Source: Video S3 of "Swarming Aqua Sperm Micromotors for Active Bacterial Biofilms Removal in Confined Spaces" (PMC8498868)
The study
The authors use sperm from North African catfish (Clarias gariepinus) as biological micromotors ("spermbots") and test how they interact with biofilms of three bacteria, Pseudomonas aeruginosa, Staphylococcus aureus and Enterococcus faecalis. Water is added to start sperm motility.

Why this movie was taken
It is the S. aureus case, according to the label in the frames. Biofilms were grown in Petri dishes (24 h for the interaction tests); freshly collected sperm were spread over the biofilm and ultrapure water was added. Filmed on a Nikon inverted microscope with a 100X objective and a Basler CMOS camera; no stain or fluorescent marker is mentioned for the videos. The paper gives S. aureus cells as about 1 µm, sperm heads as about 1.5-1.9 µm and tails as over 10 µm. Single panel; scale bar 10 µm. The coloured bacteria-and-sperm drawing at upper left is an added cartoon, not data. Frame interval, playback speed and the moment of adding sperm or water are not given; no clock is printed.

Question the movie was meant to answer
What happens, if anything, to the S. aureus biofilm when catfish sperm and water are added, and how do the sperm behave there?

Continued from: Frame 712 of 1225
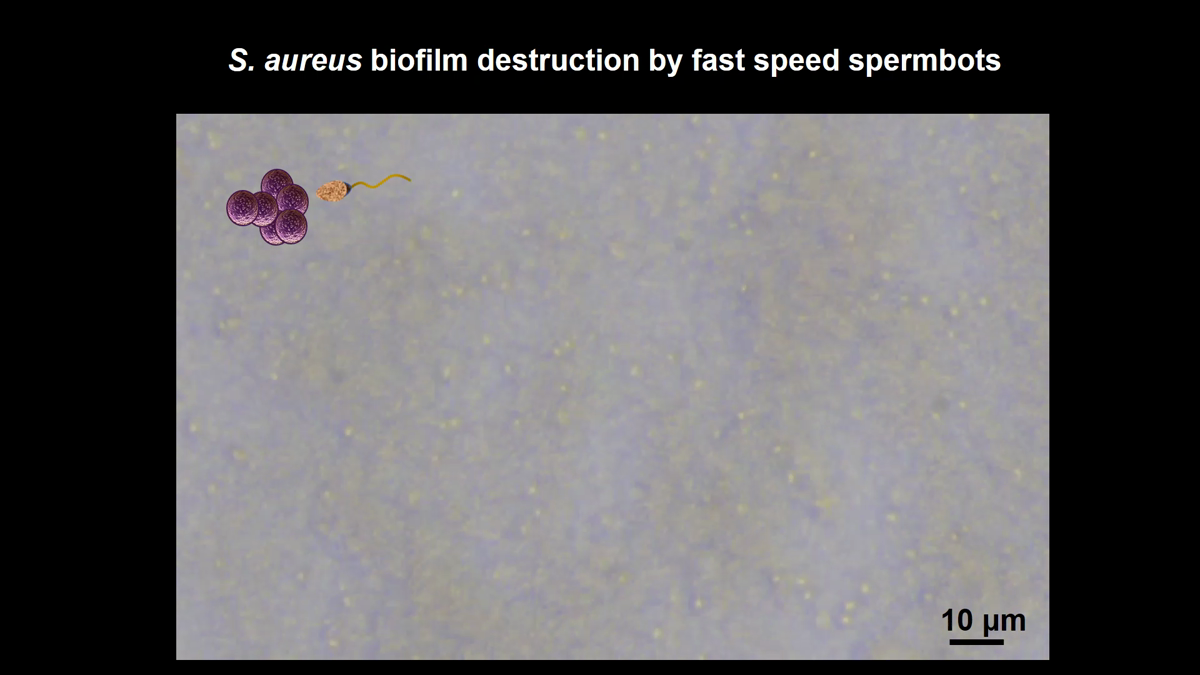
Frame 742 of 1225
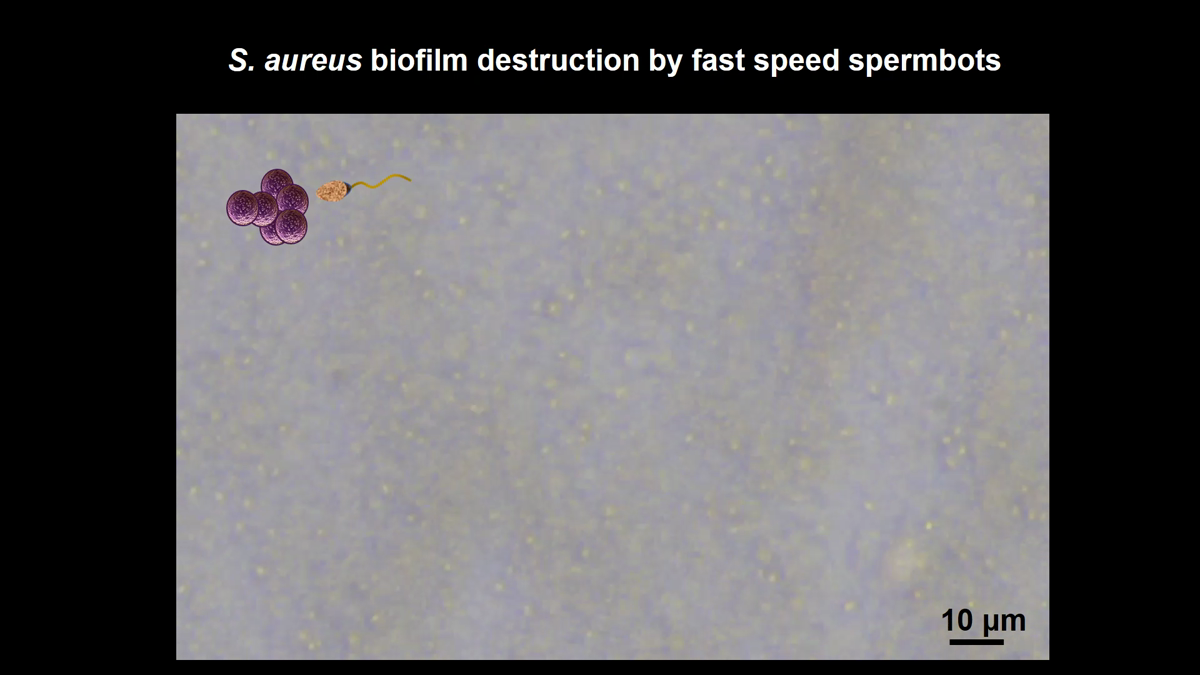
A larger suspended body is carried in beside the cell-poor zone, still without any visible tearing of a biofilm. It emerges at the edge of the view around frames 717-722, is compact and bright by frame 727, then moves steadily inward about 15 µm in all while broadening and fading to a soft disc roughly 6 µm across. The pale zone and its darker band drift about 20 µm over the interval in a broadly similar direction, so the body is a passenger of the same motion. Broadening with fading suggests passage through the focal depth rather than break-up, since no cells spread from it. It is larger than one coccus or sperm head. It could be a loose bacterial aggregate, but bodies of this size also occur among catfish sperm without bacteria in the same study, so it may come from the semen.

The specks are a little more numerous and still change places every few frames, much faster than the zones or the body. Slow flow or a sliding sheet therefore carries the large features, while something local moves the small cells; swimming sperm are the likeliest guess.

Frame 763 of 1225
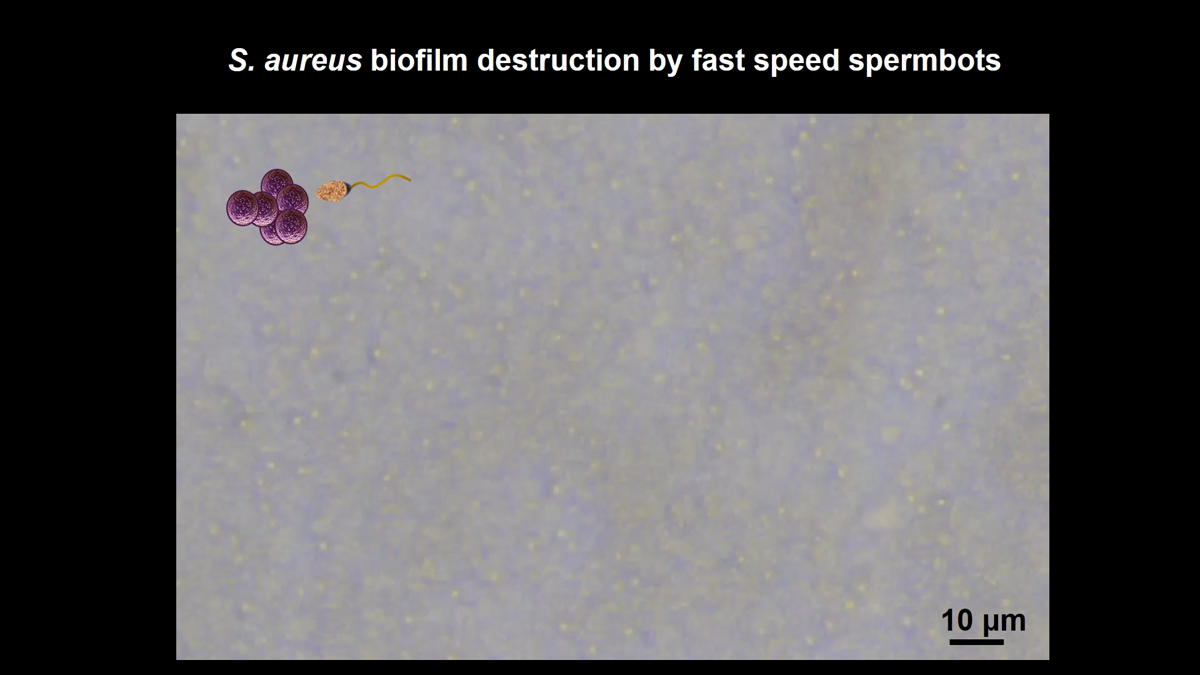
The loosened material keeps drifting, and nothing tears or clears. The body that entered earlier travels about 10 µm farther in roughly the same direction. It holds a compact outline until about frame 753, then fades to a faint smudge with no cells visibly spreading from it. That fits continued slow transport out of the focal depth better than break-up, though gradual loosening cannot be excluded. The cell-poor zone loses contrast with its surroundings, while the darker band beside it survives, slightly reshaped, so the unevenness relaxes rather than maturing into a hole.

The specks, which could be cocci or sperm heads, remain about as numerous and mostly cannot be matched between moments, whereas the larger features stay recognisable. They share no common direction, so they are not just a faster layer of the same flow. Cells passing quickly through a thin focal depth contribute, and so may image noise, but active swimming or stirring by sperm fits well. No single swimmer is traced, so sperm action is inferred, and lasting biofilm loss at this spot is not shown.

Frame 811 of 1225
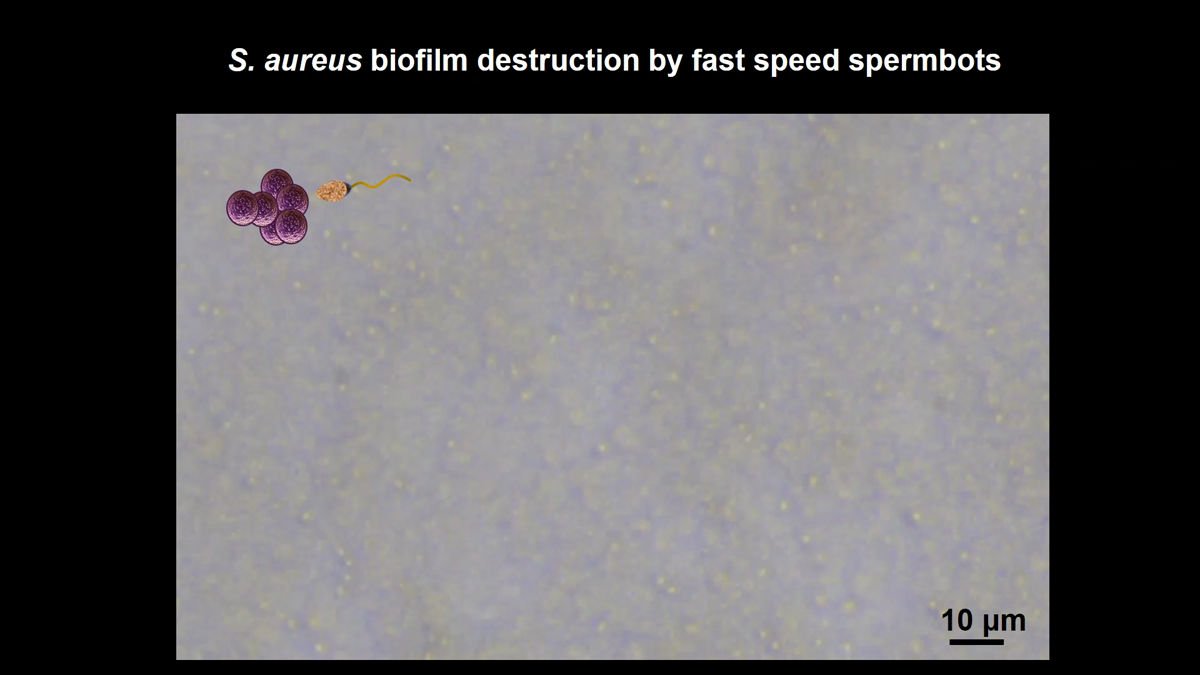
The small cells stay agitated while the uneven material drifts on, with no new tearing and no return to a settled layer. The darker band, probably denser cocci and matrix or defocused material, does not dissolve in place: it is carried about 25 µm with the rest of the view and progressively leaves across the upper edge, so less of it remains by frame 811. The drift slows somewhat after about frame 790. The smudge left by the larger body is last suggested near frames 771-779 and then cannot be separated from its surroundings; no cells are seen streaming from it.

Specks about 1 µm across fall slightly in number, by about a tenth, with no burst of release. They still cannot be followed over a few frames, although the zones around them move only a micrometre or two. Slow residual flow or a sliding sheet is enough to explain the zones. The reshuffling of single cells needs something more local, and swimming sperm remain the best guess, whether the specks are the sperm themselves or cocci they disturb.

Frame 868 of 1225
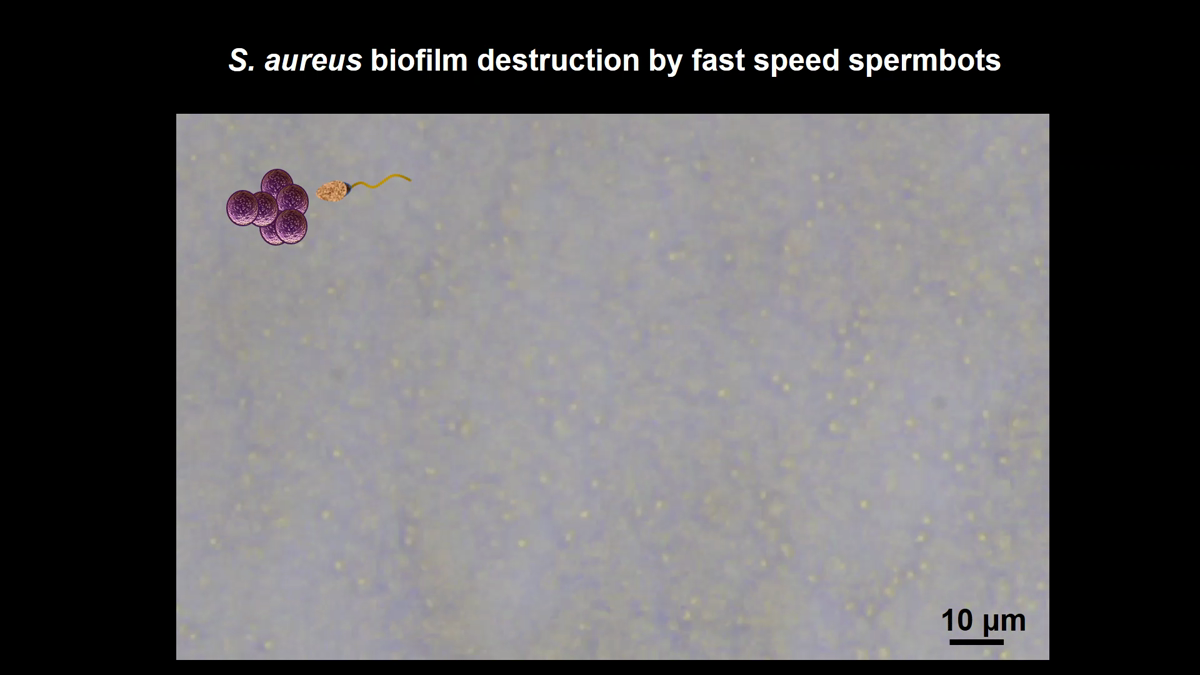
The small cells remain loose, and they are unevenly spread: about two thirds of the specks lie in the half of the view away from the cartoon, most markedly near frame 829, and the difference eases by frame 868 as numbers rise elsewhere. By about frame 849 a loose group of several cells lies in that half, and by frame 868 another group of about ten sits with gaps of a few micrometres between cells. I cannot tell whether this is the same group carried along. Cocci held by matrix in a biofilm normally touch or nearly touch, so this spacing fits separate cells, either loosened cocci or sperm heads, better than a newly shed fragment.

The darker shade leaves across the upper edge as the broad zones drift about 27 µm. A faint pale area beside a darker streak, already suggested at the opposite edge at the start of the interval, becomes clearer as it is carried in. Its edges stay soft, so it resembles the earlier uneven material more than a hole torn here. The cells still change places far faster than these zones, as stirring or swimming by sperm would produce.

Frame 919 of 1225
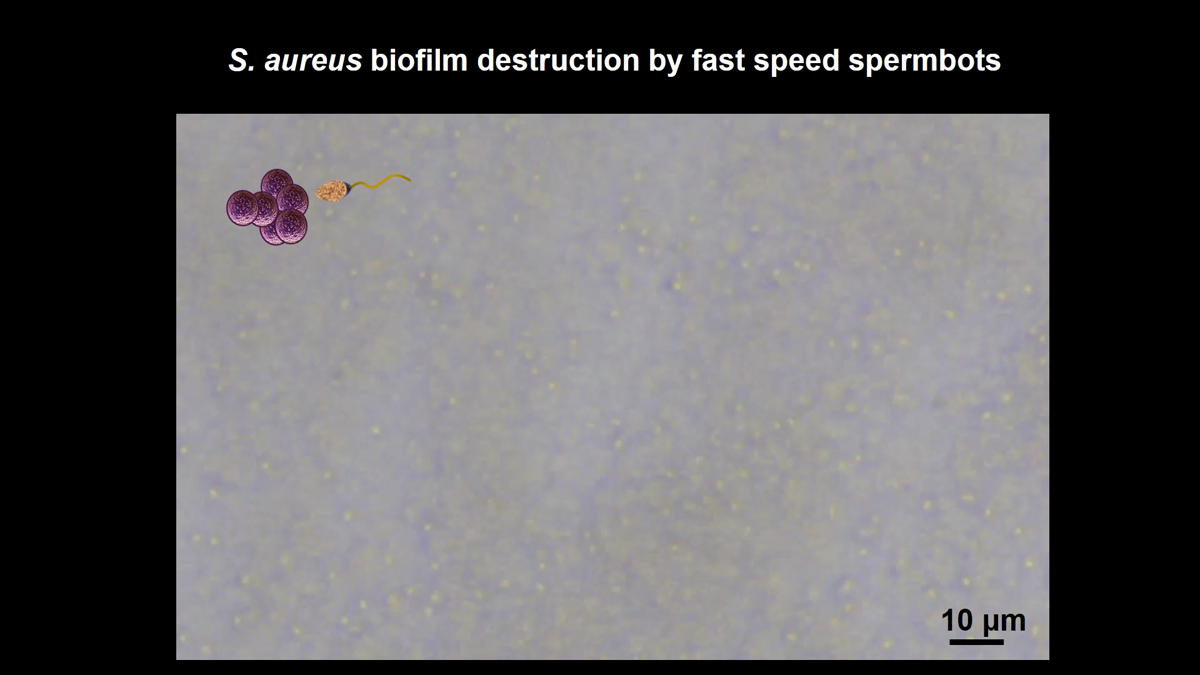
The uneven material is carried farther into view, with no lasting hole torn. The pale area that began at the lower edge extends inward by very roughly 20 µm and becomes a soft, slanting tract. The broad, darker zone beside it, possibly denser cocci and matrix or defocused material, grows more distinct from about frame 893. Another pale area nearer the far side shifts in a similar direction, which favours shared slow flow, a sliding sheet or stage movement over one sperm clearing its own path.

The loose group of about ten specks does not persist, and by frame 919 specks are spread almost evenly through both halves of the view. The gathering I noted was therefore a passing arrangement, not a cohesive fragment. Other small groups form along the tract's margin around frames 893-911 but cannot be followed either. Cells that regroup within a few frames while the zones creep by a micrometre or two are moving separately from the bulk. Swimming sperm, or cocci jostled by them, would do this, but single cells cannot be identified, so it remains a guess.

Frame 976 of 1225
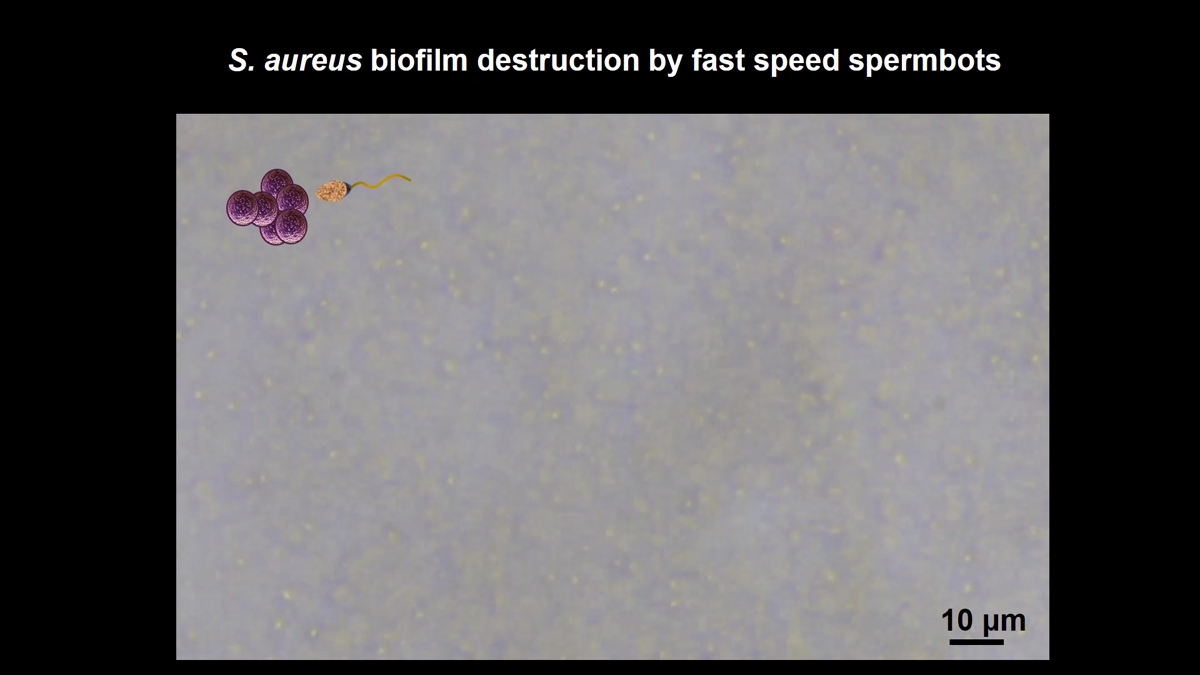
The slow drift continues and the cell-poor tract loses its form without leaving a clearing. Its slanting outline softens by about frame 938 and is barely separable from its surroundings by frame 976. The darker zone beside it, possibly denser cocci and matrix or defocused material, rises with the drift and changes shape, its densest part lying nearly 20 µm farther in by frame 976. A faint pale area follows behind it. The broad zones as a whole move only about 15 µm, never faster than about 0.5 µm per frame, so there is no pulse of flow; slow carriage plus reshaping of soft material is enough, and local digging by one sperm is not needed.

A short row of specks stands out near frame 947 but cannot be matched ten frames later, so it was not a cohesive chain. Specks fall by about a quarter over the interval. Cells leaving the thin focal depth, or thinner material drifting in, would lower the count, so this does not by itself show loss. If many are sperm, fewer entering from above would also do so. Those that remain still change places quickly.

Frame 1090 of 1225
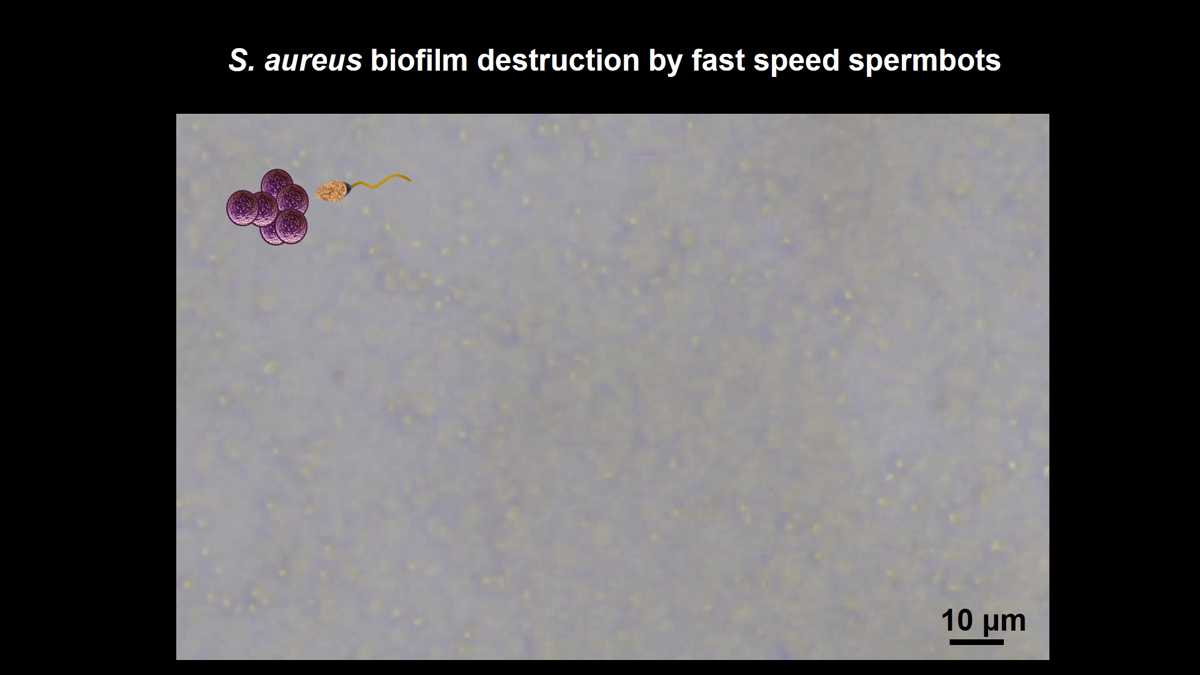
The uneven material keeps drifting together while its contrasts first sharpen and then relax, and no lasting clearing forms. The darker zone, possibly denser cocci and matrix or defocused material, sharpens by about frame 1014. It then shifts toward the upper edge and fades to a faint shade by frame 1090. The pale area beside it is clearest around frames 1045-1071 and moves about 20 µm toward the far side and as much upward before blurring. Because the two move in broadly the same direction, at a slow and fairly even pace, bulk flow, a sliding sheet or stage movement explains them better than one sperm clearing a path.

Specks, mostly single with a few close groups, do not recover their earlier numbers. They stay about a quarter below the level of frame 919, lowest near frame 1054, with only a slight rise by frame 1090. Fewer cells in the focal plane, whether cocci or sperm, could result from drift, settling or a focus change, so this is not proof of loss. Those present still change places faster than the zones, so local stirring, perhaps by sperm, has not ceased.

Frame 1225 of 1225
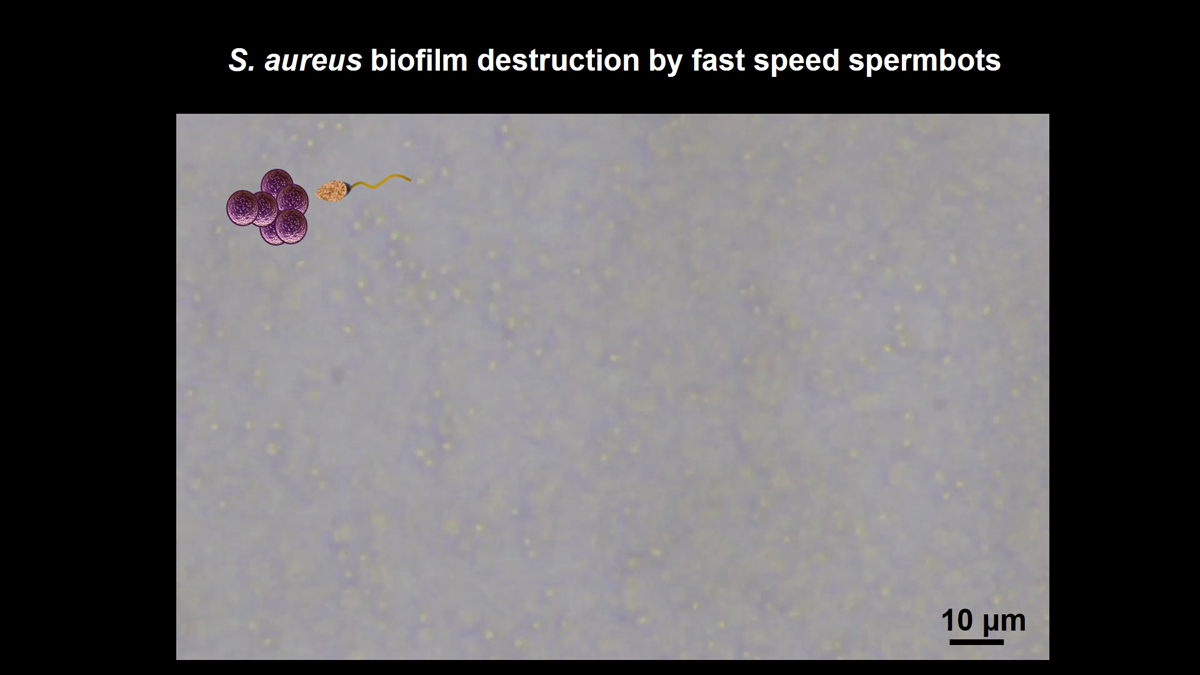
The small cells are still dispersed and agitated when the recording ends, with no lasting clearing. The earlier pale area blends away by about frame 1113. Another cell-poor area appears at the lower edge by about frame 1135, is clear by frame 1157 and extends inward by about frame 1180 beside a faint darker band, then softens into a broad pale zone by frame 1225. Several specks lie within it, so it is thinned rather than empty. The whole view drifts about 50 µm in the same direction over this interval, so this zone too is carried in rather than opened here.

Specks increase by about a third, gathering loosely near the cartoon from about frame 1135 and beside the pale zone near frame 1203. They keep gaps of micrometres and change arrangement, unlike matrix-bound cocci. More cells entering the focal plane, released cocci or newly arriving sperm would all raise the count.

The layer never regains the stable grain it had during the first 400 frames or so, which fits a biofilm that has been loosened. Sperm swimming among the cells is a reasonable cause, but specks cannot be assigned to either cell and the view has moved, so the movie does not prove it.

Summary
*S. aureus* cocci lack flagella, so they move only when something carries or jostles them. Catfish sperm are switched on by fresh water and could push or stir cells out of the matrix. For the first 385 frames or so a fine-grained layer, probably the biofilm, keeps most of its pattern from one moment to the next. A pale tract opens in it from about frames 52-58, reaches about 45 by 24 µm at frame 130, and only partly relaxes by frame 283. From about frame 400 the grain scrambles without sliding, and by frame 460 its pattern is lost. The view then shifts in abrupt, nearly rigid steps (about frames 463-493, 526-568 and 598-610), probably stage or dish movement, followed by a slow drift the other way to the end. Specks about 1 µm across become numerous from about frame 490 and change places every few frames. Later cell-poor zones (about frames 658-712, 811-919 and 1135-1225) are carried in by the drift, not opened in view. The layer behaves as if it changes from held to loose.

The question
The movie answers partly for the bacteria and only indirectly for the sperm. The loss of a stable grain between frames 400 and 460, before the large shifts, is consistent with biofilm loosening in place, though a focus change could contribute. The pattern does not return, but the view has moved well over 100 µm, so before and after are different places. The specks may be cocci, sperm heads or both: the same study's movie of sperm in water alone shows heads as specks of the same width, with tails hardly ever resolved, so a missing tail is no evidence against sperm. Only about one speck in ten stays within 1 µm over three frames, with no shared direction, while the broad zones move 1-2 µm. That suggests swimming or local stirring, but no single sperm can be followed, and its speed, path and contact with bacteria cannot be judged. Destruction by fast sperm, as the label states, is plausible but not proven.

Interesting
First, the layer loosens in place before it moves (frames 400-460), earlier in the half with the old tract than on the far side. Sperm working in the layer, or water softening the matrix, could cause this; I favour sperm, with low to moderate confidence. Water-only and immotile-sperm controls on a locked stage and focus would separate them.

Second, the specks move individually while the zones drift together. In the sperm-only movie similar specks scatter early, partly in a shared flow, and mostly stay put later, as sperm losing motility would. Specks here are still agitated at frame 1225, so many may be active sperm. Confidence is moderate for local agitation and low for identity; labelling bacteria and sperm separately would settle it.

Third, speck numbers rise from about frame 490 to about 742, fall to a low near frame 1054 and rise again by about a third. This could be release of cocci, arrival of sperm or cells crossing the focal depth. Confidence is low; timed imaging through depth with counts of each labelled cell would tell.

